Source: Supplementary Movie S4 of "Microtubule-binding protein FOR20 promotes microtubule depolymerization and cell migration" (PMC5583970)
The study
The authors use purified proteins and cultured human cells to ask whether FOR20, a conserved centrosomal protein, acts on microtubules. One part compares where GFP-tagged proteins sit on microtubules assembled in vitro.

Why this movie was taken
It is the comparison movie with GFP-EB1, a known microtubule-binding protein; there is no FOR20 and there are no cells. Short TAMRA-labelled seeds of porcine brain tubulin, stabilised with GMPCPP, are held on a cover glass by anti-TAMRA antibody. Free tubulin (12 µM, 10% Alexa 594-labelled), GTP and 30 nM GFP-EB1 are added. Seeds and any tubulin added to them are both excited at 561 nm and both appear red; free labelled tubulin is also red. Green is taken to be GFP-EB1 (the legend does not name its colour). Single panel, TIRF microscopy, one image every 2.5 s; the printed clock runs from 00:00 to 18:32 (min:s). Scale bar 5 µm.

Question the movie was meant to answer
Where is GFP-EB1 found relative to the microtubules, and does this change over time?

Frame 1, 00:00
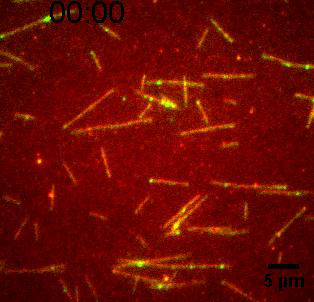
This is microtubule assembly rebuilt from purified parts. Each seed is a short microtubule locked in a stable state by GMPCPP, a slowly hydrolysed GTP analogue, so it gives free GTP-tubulin a template to add to at both ends, normally faster at the plus end. After incorporation tubulin hydrolyses its GTP, leaving a short cap of recently added subunits over an older GDP lattice; loss of the cap leads to rapid shrinkage. In other work EB1 binds between protofilaments, prefers the nucleotide state of that cap and exchanges within seconds, so it follows growing ends without being carried along. The movie tests whether GFP-EB1 behaves this way here.

At the start, microtubules of about 2 to 13 µm are already present. The longer ones have probably elongated, but seed and new lattice share a channel, so their boundary cannot be placed. GFP-EB1 is faint along many lattices and concentrated in spots. One sits at a single end of an isolated microtubule near the centre, as expected for a growing plus end. Others lie partway along filaments or where several overlap; these could be ends growing along neighbours, summed signal from bundles, or EB1 clusters. A single frame cannot show growth or tracking, so the test is whether these spots advance with the ends.

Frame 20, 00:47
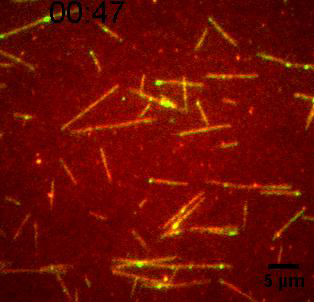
These microtubules show dynamic instability: ends grow slowly, then shorten abruptly. The upper end of the long diagonal filament left of centre and the lower end of one near the top each gained about 1 µm in 47 s. By contrast, a short microtubule below centre lost nearly half its length between 0:15 and 0:25, and several others lost 1 to 2 µm within about 10 s, as expected when the cap is lost and the GDP lattice peels apart. The remaining stubs are probably the seeds, since GMPCPP lattice resists depolymerisation.

The bright GFP-EB1 spots do not advance with growth. At least three filaments shrank back to an EB1 spot previously lying within them, leaving it at the tip. Such spots may mark seed ends or EB1 clusters. The extending ends carry no comparable spot, though weak tip enrichment could be missed. The end spot on the isolated central microtubule also stayed put without elongation, so my earlier reading of it as a growing plus end is doubtful.

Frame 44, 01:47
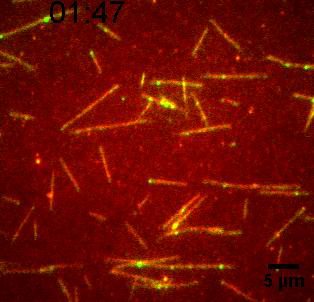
Growing ends now pass beyond GFP-EB1 spots and leave them behind, the clearest sign yet that these spots are not tip-tracking EB1. The filament above the central cluster elongated about 1 µm past its end spot. One of the paired filaments at far right did the same, and another just right of the cluster grew about 1.5 µm beyond a spot that is now internal. EB1 exchanging on a moving cap should have advanced with these ends. Their new lattice carries weak GFP-EB1, with no clear comet.

Other filaments kept undergoing catastrophe: the cluster's upper-left filament lost about 1.5 µm. A short microtubule right of centre collapsed after 1:27 to an EB1-positive dot, suggesting a clump or very short seed fragment rather than cap binding. Not every spot persists, though: the bright one ending the lower-right bundle vanished by 1:17, probably as one bundled filament shortened. The isolated central microtubule and its end spot hardly changed.

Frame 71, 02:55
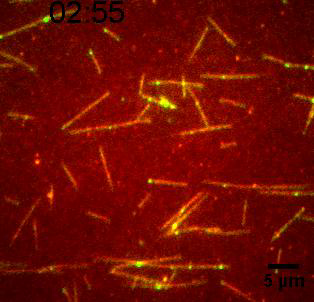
Single ends now complete cycles of loss and regrowth, and GFP-EB1 spots still do not travel with them. The long diagonal filament left of centre lost about 2.5 µm from its upper end by 2:05, then slowly regained a little. The vertical filament crossing just right of the central cluster grew until about 2:05, then shed roughly 3 to 4 µm within 20 s, while the slanted filament beside it kept growing. The vertical stub briefly looked brighter in EB1, perhaps a short-lived accumulation. The lower-right diagonal shortened back to its internal EB1 spot, again leaving that spot near the tip.

The dot left by the earlier collapse right of centre has regrown into a microtubule of about 2.5 µm, so it was probably a very short seed rather than an inert EB1 clump. A 5 µm filament below centre likewise collapsed to a faint dot by 2:32. One EB1 spot on the long horizontal filament left of the cluster moved about 1.5 µm along the lattice and settled by 2:30, well inside both ends, so not every internal spot is fixed. It looks like an EB1 cluster sliding or diffusing on the lattice, not a cap. Other ends gained 1 to 1.5 µm, including the filament above the cluster, without a clear EB1 comet. Weak lattice-wide EB1 persists, and the isolated central microtubule's end spot remains fixed.

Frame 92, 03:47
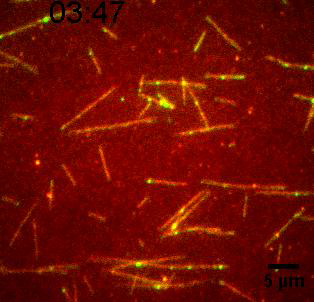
Shrinking ends now seem richer in GFP-EB1 than growing ones, the opposite of cap tracking. The long filament to the right above the central cluster grew only slightly until about 3:15, then lost about 5.5 µm by 3:42. GFP-EB1 strengthened to about 1.5 to 2 times its earlier level along the last 1 to 2 µm of the retreating filament and stayed there once shortening paused. The filament near the top, above it, also brightened as it lost about 3 µm from its lower end after 3:35. EB1 may accumulate on exposed seed lattice or altered end structures. A delay between channels could exaggerate this during shrinkage, but not during the pause. It also makes signal noise a less likely reading of the brightened stub at 2:25.

Growth still leaves spots behind: the lower-right diagonal extended about 1.3 µm beyond its EB1 spot, and the long left diagonal gained a similar length without a comet. The short microtubule right of centre that had regrown collapsed again to an EB1-positive dot by 3:47, supporting a tiny, reusable seed.

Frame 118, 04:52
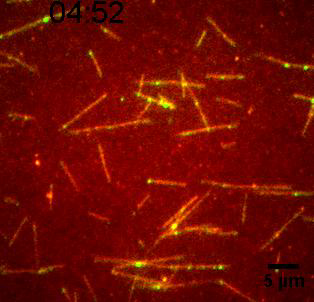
GFP-EB1 enrichment on a shortened microtubule proves temporary. The filament to the right above the central cluster, EB1-rich after its retreat at 3:47, regained roughly 1 µm by 4:20 as its signal weakened, with no comet on the new growth. This argues against stable binding to exposed seed alone and fits a passing change in end structure or bound EB1, though brightness fluctuations could contribute.

Elsewhere, growth still outruns fixed spots: the upper-right filament extended about 1.5 µm past its EB1 spots, and a filament in the bundle below centre grew 2 to 3 µm beyond its own. One possible exception is the cluster's upper-left end, where an EB1 spot persists from about 4:30 with perhaps 0.5 µm of extension; filament overlap there could also explain it.

Catastrophes continue. The long left diagonal lost about 2 µm, mostly between 4:20 and 4:30, and a lower-left filament lost about 3 µm around 4:10 to 4:20. The tiny seed right of centre regrew to about 2 µm.

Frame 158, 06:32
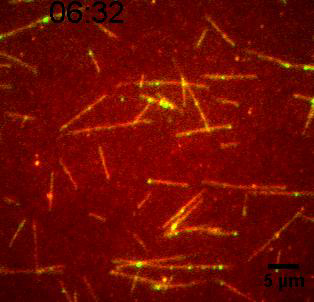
Growth continues at roughly 1 to 1.5 µm/min while most bright GFP-EB1 spots keep their places, so most are not bound to moving caps. The filament above the central cluster and the filament to its right at its far end each extended about 2 µm, and the lower-right diagonal nearly 2.5 µm, all without a clear comet.

One end behaves differently. The horizontal filament running right from the bundle below centre grew about 1.3 µm by 5:50 at 1.2 µm/min with GFP-EB1 at its tip nearly twice as bright as on the lattice behind, then shortened back to its starting place by about 6:05. That is what EB1 exchanging on a growing cap would do, though a particle held at the tip would look alike.

The cluster's upper-left spot, my possible exception at 4:52, faded without advancing. A neighbouring microtubule crossed it while growing, then shortened between 6:15 and 6:32, so overlap is the better explanation. Shortening again leaves EB1-rich tips. The filament below and right of the cluster lost about 1 µm after 6:15, exposing a brighter end at an existing spot, and a short vertical one at lower right lost about 2 µm, leaving its stub richer in EB1. Retreat may uncover prebound EB1 or create end structures it prefers; these images cannot separate the two.

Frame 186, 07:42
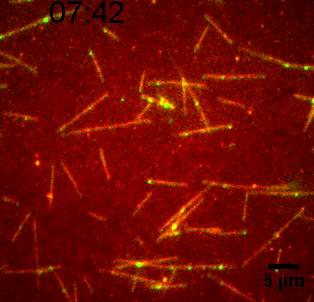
The same growing end now carries GFP-EB1 with it again. On the horizontal filament running right from the bundle below centre, the tip gained about 1.4 µm, and its end spot advanced steadily with it at roughly 1.3 µm/min, nearly twice as bright as the lattice behind. A mark within the filament stayed put, so this looks like elongation rather than sliding. A spot that reappears at similar brightness in a second growth phase fits EB1 exchanging on a renewed cap, though a particle carried at the tip is possible. It is not the rule: the filaments at upper right still extended past fixed spots.

Shortening continues to leave temporary enrichment. The filament above the cluster lost nearly 7 µm by 7:07, stopping near its internal spot; EB1 there brightened briefly, then weakened as the end regrew almost 2 µm by 7:42. The EB1-rich stub at lower right lost its signal as it regrew about 1 µm. The tiny seed right of centre lost its microtubule again by about 7:00. The isolated central microtubule kept its end spot, while its opposite end gained perhaps 0.5 µm and lost it again.

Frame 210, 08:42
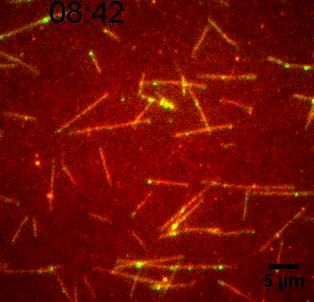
The moving GFP-EB1 end spot continues, which strengthens the case for tip tracking on at least one growing end. The horizontal filament beside the bundle below centre gained about another 1.5 µm, and its spot, though dimmer, is still at the tip. A particle carried at the end remains possible. Elsewhere growth still leaves internal spots behind, as on the filament below and right of the cluster, which extended roughly 0.5 µm past one.

Catastrophes dominate the interval. The upper-right filament lost over 4 µm, mostly between 7:52 and 8:12; EB1 brightened on its remaining lattice and new tip, then partly faded without much regrowth. The vertical filament at the cluster shed about 3.5 µm by 8:22, and a thin lower-left microtubule lost roughly 7 to 8 µm, leaving a short stub. That stub is not strikingly EB1-rich, so enrichment does not follow every retreat. A bottom-right filament shrank back to an internal EB1 spot, consistent with prebound EB1 being uncovered.

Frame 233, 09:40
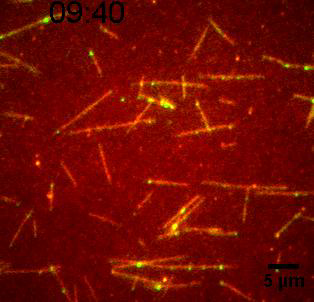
Catastrophes dominate again, and two separate behaviours of shrinking tips now show up. The slanted filament just right of the cluster, which had grown up across the filament above it, lost at least 6 µm between about 9:00 and 9:35, and the lower-right diagonal lost about 3.5 µm. Both stopped at GFP-EB1 spots already visible within their lattice, supporting the uncovering of prebound EB1. The diagonal had stopped at the same place near 0:20 and 2:15, so that spot probably sits at a seed end.

The filament with the moving end spot differs. Its tip grew slightly until 9:02, then lost over 3 µm by 9:20, ending where it had ended near 0:50, 3:40 and 6:05, probably its seed end too. GFP-EB1 is at the new tip, although no fixed spot was visible there during growth. EB1 may have bound anew, or a particle may have followed the retreating end.

On the filament below and right of the cluster, an internal EB1 spot moved nearly 2 µm along the lattice after 8:42, deeper into the filament and away from its nearer end. That fits an EB1 cluster moving on the lattice rather than a cap. The filament above the cluster extended about 2 µm leftward without a clear comet. The isolated central microtubule is little changed.

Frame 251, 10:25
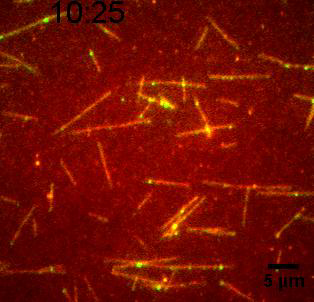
Retreating microtubules again end at GFP-EB1-rich tips, by two routes. The lower-left diagonal peeled back about 4 µm around 10:02 to 10:10 and stopped at an EB1 spot already visible within its lattice, as expected if prebound EB1, possibly at a seed end, was uncovered. The filament running down and left from the cluster lost about 3 µm in steps, pausing where it crosses a neighbour; by 10:25 EB1 marks its new tip, where no internal spot was evident. EB1 therefore probably bound there anew.

Below and right of the cluster, EB1 and tubulin signals jump together at a crossing between 10:17 and 10:25, with about 1 µm of new material beyond it. That is several times faster than the growth seen so far, so a free end settling near the glass or a landing aggregate is likelier than a comet.

The formerly advancing end in the bundle below centre did not extend and its EB1 dimmed, leaving tip tracking there unresolved.

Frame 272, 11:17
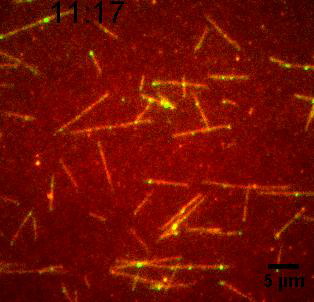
GFP-EB1 now advances with a second growing end, strengthening the case that it can track caps. The filament running down and left from the cluster regrew over 1 µm at about 0.9 µm/min, and its EB1 spot moved with the tip, nearly twice as bright as the lattice behind, before it reached the neighbouring filament; only after that does overlap confuse the reading. The horizontal filament beside the bundle below centre, the end that tracked earlier, resumed growth at about 1 µm/min, again with EB1 at its tip. A carried particle is not excluded in either case. Most other spots stayed fixed.

Catastrophes again leave EB1-rich ends. The filament right of and above the cluster lost over 3 µm by 10:50; EB1 brightened on its remaining lattice, then slow regrowth began. After 11:10, the filament above the cluster retreated to its internal spot, which brightened. The upper-right filament lost about 2.5 µm and stopped where it had stopped near 1:05, 2:55 and 8:15. A faint EB1 mark already lay there, so it is probably a seed end rather than a newly marked tip.

The bright crossing noted at 10:25, with its extra material, was gone by 10:35, fitting a transient landing or free end rather than growth.

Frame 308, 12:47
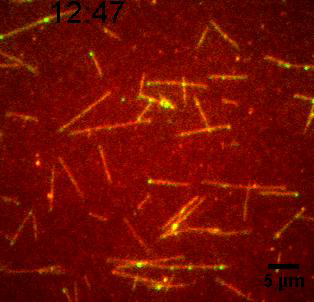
GFP-EB1 now travels with two further growing ends. The filament above the cluster retreated slightly further by 11:32 with its EB1 spot at the tip, then regrew about 1.4 µm leftward by 12:47 at roughly 1.3 µm/min with the spot still there, so that spot is no longer fixed. The left filament of the lower-left pair lost over 3 µm by 11:30 and then regrew at about 1.3 µm/min, its EB1 tip more than twice as bright as the lattice behind. The filament running down and left from the cluster shortened near 12:05, and its EB1 tip then reappeared and advanced again. Renewed binding to a re-formed cap fits these cycles, but a particle held at the end would also explain a spot that follows shortening.

A visible EB1 comet is not needed for growth: two thin filaments, at left and lower centre, gained about 2 and 1.7 µm without one, and the tip spot on the horizontal filament beside the lower bundle dimmed as it grew.

Catastrophes again left both kinds of EB1-rich tip. The far-right filament shrank by 11:35, with EB1 bright along its retreating end, to an existing internal spot. The one right of and below the cluster lost about 2.5 µm between 12:17 and 12:32, and EB1 brightened at its new tip, away from its internal spot, suggesting new binding.

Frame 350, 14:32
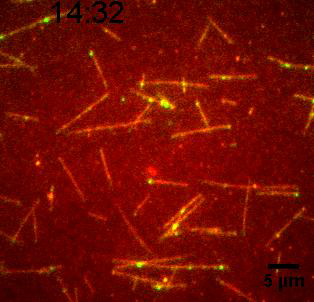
Growth without a GFP-EB1 comet and growth with one now run side by side. The isolated filament at upper left gained about 2 µm, roughly 1.1 µm/min, from the end opposite its bright EB1 spot and without a comet. That bright spot therefore does not mark this growing end. The lower-right diagonal likewise grew nearly 2 µm past its spot. By contrast, the left filament of the lower-left pair kept growing at about 1.3 µm/min with EB1 at its tip, bright until about 13:20 and dimmer after it passed its neighbour. The filament running down and left from the cluster also advanced, at about 1.4 µm/min, with a fading EB1 tip.

The tip-tracking candidate above the cluster moved another 0.7 µm or so by 13:22, with EB1 still at its tip, then stalled where it meets a vertical filament. Contact may hinder growth, but that filament was shortening there too, so the spot is no longer clearly a moving cap. Below and right of the cluster, another end grew about 1 µm with intermittent EB1, weakly suggesting exchange at the tip.

Just right of the cluster, a filament grew past an internal spot, then lost about 2 µm between 13:57 and 14:15, stopping at that spot, where its long retreat had also ended at 9:35. This supports prebound EB1, perhaps at a seed end, being uncovered.

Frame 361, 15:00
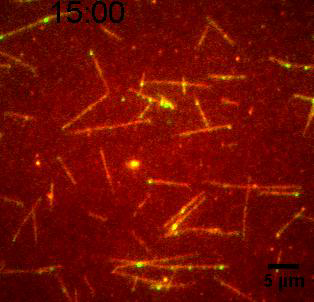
Catastrophes dominate, and the outcomes show that GFP-EB1 enrichment is not a necessary result of shortening. The thin diagonal above the lower bundle held its length until about 14:42, then lost more than 4 µm from its upper end over some 15 s. The filament to its upper left lost about 3 µm, mostly by 14:42. Neither stub gained a clear EB1 spot, as expected if GDP lattice simply peeled away without exposing or recruiting much EB1.

Two other retreats did leave EB1 at the tip. The lower-right diagonal lost about 2 µm and stopped at its existing internal spot, as it had near 0:20, 2:15 and 9:30, so the spot probably sits at or near a seed end. The filament running down and left from the cluster, whose growing tip had carried EB1, lost about 3 µm, and by 14:50 its new tip carried EB1, probably newly bound. Meanwhile the left filament of the lower-left pair was still growing with faint EB1 at its tip.

A blob with both signals appeared away from any filament at 15:00, probably a drifting aggregate; this supports aggregates as one source of transient bright signal.

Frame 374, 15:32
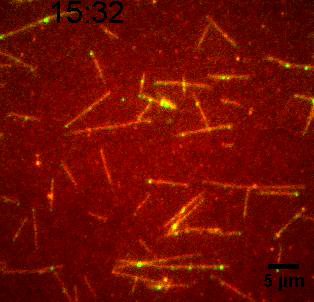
Catastrophes again outpace growth, and the lattice each microtubule exposes differs in how much GFP-EB1 it carries. The vertical filament above the lower-right bundle lost over 3 µm between 15:15 and 15:27. The left filament of the lower-left pair, which had grown with EB1 at its tip until 15:00, lost over 3 µm by 15:15, and that tip signal vanished, as expected for EB1 on a growing cap. The spot left where the pair meet stays with the right-hand filament. Neither stub gained a bright spot, as expected when plain GDP lattice peels away.

The former tip-tracking candidate above the cluster shed about 2 µm between 15:05 and 15:10. Its shortened end is EB1-enriched, while a spot remains on the vertical filament it had met, so some of the signal I assigned to its tip probably belonged to that neighbour. The cluster's upper-left filament then retreated to an existing EB1 spot, again consistent with uncovering.

The isolated upper-left filament lost about 1.5 µm after 15:27 from its previously growing end, leaving its opposite-end EB1 spot unmoved. Contact with the long diagonal may have contributed, but this is unproven. The aggregate had left its site by 15:05, supporting a transient visitor.

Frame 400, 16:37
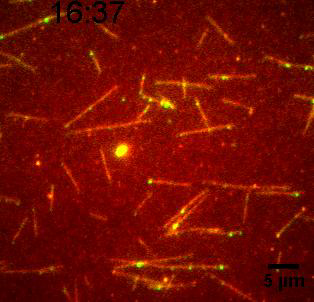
Slow elongation and abrupt loss coexist, and only one end clearly carries GFP-EB1 as it grows. The long left diagonal gained nearly 2 µm and the filament right of and above the cluster about 1 µm past its internal spots, both without a comet. At right, the lower horizontal filament also grew nearly 1 µm beyond its EB1 spot, whereas its longer neighbour lost about 2.5 µm between 15:45 and 15:55 without gaining a bright end spot.

At lower left, the diagonal lost about 3 µm between 16:15 and 16:27, stopping at the EB1 spot where it had stopped at 10:10, again favouring uncovering of EB1 near a seed end. The spot where it had met a horizontal filament faded too, so overlap probably contributed to that signal. The tiny seed right of centre shed its microtubule again by 15:55.

The horizontal filament beside the central lower bundle grew about 1 µm from 15:40 at 1.2 µm/min with EB1 at its tip. At 16:35 a much brighter EB1 body appeared within one frame about 1.5 µm behind that tip. Such a sudden arrival is a landing cluster or particle, not gradual binding to a cap. A large body with both signals appeared off any filament at 16:37, probably another aggregate.

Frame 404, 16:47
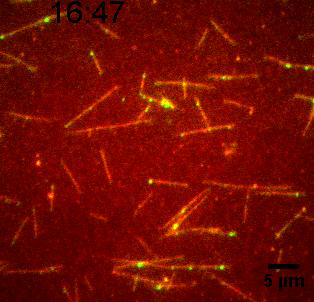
Shortening again gives different outcomes depending on whether GFP-EB1 already lies in the lattice, as expected if retreat uncovers EB1 rather than recruiting it. In the bottom bundle, the uppermost filament peels back steadily by about 1.3 µm or more in 10 s, several times faster than growth here, and its new end gains no bright spot, which fits GDP lattice coming apart after its cap is lost. The diagonal filament at upper right also loses nearly 1 µm from its upper end without gaining a spot. By contrast, the horizontal filament beside the central lower bundle loses about 0.5 to 1 µm of its weakly EB1-marked far end by 16:45, ending just beyond the bright EB1 body that had landed on it at 16:35. That EB1 was therefore already bound when the end reached it, although the signal then spreads slightly toward the tip and could include new binding.

The isolated central microtubule may have lost about 0.5 µm opposite its fixed EB1 spot. The large body shrank by 16:40 and was gone by 16:42, confirming a transient visitor, probably an aggregate; a weaker, mostly tubulin body appears elsewhere at 16:47.

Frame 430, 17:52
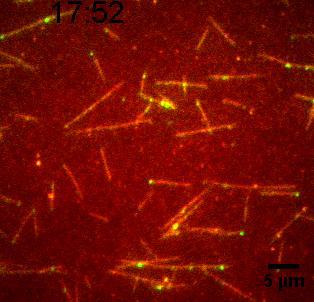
The growing end beside the central lower bundle now carries the bright GFP-EB1 body that landed on it at 16:35, so this is a weak case for cap tracking. The horizontal filament gained about 1.5 µm, mostly after 17:10; the body shifted to the tip by about 17:30 and then advanced with it as a compact spot. It is nearly twice as bright as the tip signal in this same end's earlier growth phases. EB1 exchanging on a cap may contribute, but a preformed EB1 cluster held at the tip explains the arrival and the brightness better.

The filament below and right of the cluster behaves differently: EB1 brightened near its left end around 17:20, then faded while that end grew about 0.8 µm. The long left diagonal gained about 1 µm and the isolated upper-left filament about 1.5 µm, both without a comet.

Just right of the cluster, a filament lost about 1 µm between 17:42 and 17:52, stopping again at its internal EB1 spot, probably near a seed end. A left-hand filament lost over 2 µm by 17:10 with no strong enrichment. The isolated central microtubule lengthened slightly opposite its fixed spot.

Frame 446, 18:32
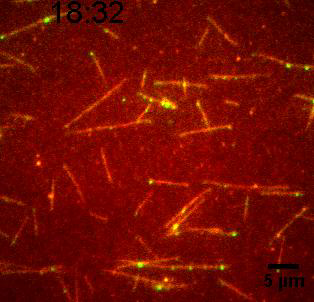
GFP-EB1 now retreats with the end it had recently advanced with. The horizontal filament beside the central lower bundle held its length until about 18:15, then lost roughly 1.3 µm by 18:25, and its compact EB1 spot moved back at the tip and stayed there, though dimmer. A pure growth cap should vanish at catastrophe, so a cluster or particle held at the tip, already suggested by its sudden arrival and brightness, fits better here. Slow, interrupted shortening with rebinding is possible.

Elsewhere, the lower of the right-hand horizontal filaments grew about 0.6 µm past its fixed spot, which dimmed, and the long left diagonal gained about 0.6 µm without a comet. The bottom-right diagonal lost over 2 µm from its upper end and gained no bright spot.

The film closes with EB1 weak along lattices and bright mainly at lasting, mostly stationary spots, several of them where shrinking ends repeatedly stop. EB1 that advances with growth was seen on only a few of the many growing ends, so tip tracking occurs but is not general here.

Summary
Stabilised seeds template growth from GTP-tubulin, and microtubules alternate between slow elongation (mostly 1 to 1.5 µm/min) and abrupt shortening. Loss of the GTP-tubulin cap is the accepted cause; the cap itself is not visible here. Shrinkage began by 0:15 to 0:25 and recurred to the end, often removing several micrometres within 10 to 30 s, for example at 3:15 to 3:42, 9:00 to 9:35 and 14:42 to 15:00. Shrinking ends returned again and again to the same places, which are therefore probably seed ends, and growth restarted from them; a tiny seed right of centre did so repeatedly.

GFP-EB1 lay weakly along lattices, usually more strongly on the presumed seeds than on new extensions, and in bright, mostly stationary spots. Growing ends commonly passed beyond these (1:47, 4:52, 14:32), and shrinking ends often stopped at them (9:40, 15:00). Four ends carried EB1 with growth for over a minute: the horizontal filament beside the lower bundle in several phases from 4:35, the filament running down and left from the cluster (10:25 to 12:00, 12:20 to 14:40), the filament above the cluster (11:45 to 13:15) and one at lower left (11:45 to 15:00). Length distribution showed no obvious trend; EB1 brightness fell by about a fifth while tubulin did not, so bleaching is likely.

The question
Partly answered. GFP-EB1 is weak along microtubules and concentrated at certain ends, internal sites and overlaps. The overall pattern is stable: many of the same spots appear at 00:00, 04:52, 10:25, 15:00 and 18:32, including the one ending the isolated central microtubule. Locally it changes: some spots fade, two slide 1.5 to 2 µm within the lattice (1:47 to 2:30, 8:42 to 9:40), some shrinking tips brighten, and a few ends carry EB1 as they grow, at about 1.5 to 2.5 times the lattice level. Its reappearance in successive growth phases at 0.9 to 1.4 µm/min supports real tip tracking, but most growing ends show no enrichment. The brightest late example followed a sudden landing of EB1 at 16:35 and retreated with its end at 18:25, so it is probably a carried cluster. Seeds and new lattice share a channel, polarity is unmarked, and weak comets could be missed.

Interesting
Shrinking ends repeatedly stop at the same EB1 spots; the lower-right diagonal had done so four times by 15:00. The recurrence is nearly certain, and seed ends are the likeliest sites. In other work EB1 prefers GMPCPP seeds to GDP extensions [PMC2761489] and concentrates at the GMPCPP/GDP junction, sometimes through whole growth and shortening events [PMC6742484]. Lattice defects that halt shrinkage remain possible. Seeds in a separate colour, with and without EB1, would test this.

Some shrinking tips become EB1-rich, then fade (3:40 to 4:20); on average the last micrometre of a shrinking end was brighter than lattice 2 µm behind. Earlier work saw no bright EB1 foci at shortening ends [PMC2761489]. EB1 may bind altered ends or exposed seed, or ride on particles. I am moderately sure of the enrichment, since channel delay and overlap can mislead. Simultaneous two-colour imaging and single-molecule EB1 would help.

The isolated central microtubule kept EB1 at one end throughout, while small length changes occurred opposite. This could be a slow-exchanging cluster or a stable site with rapid exchange. Persistence is clear; the mechanism is a guess. Bleaching the spot, plus polarity marking, would distinguish them.

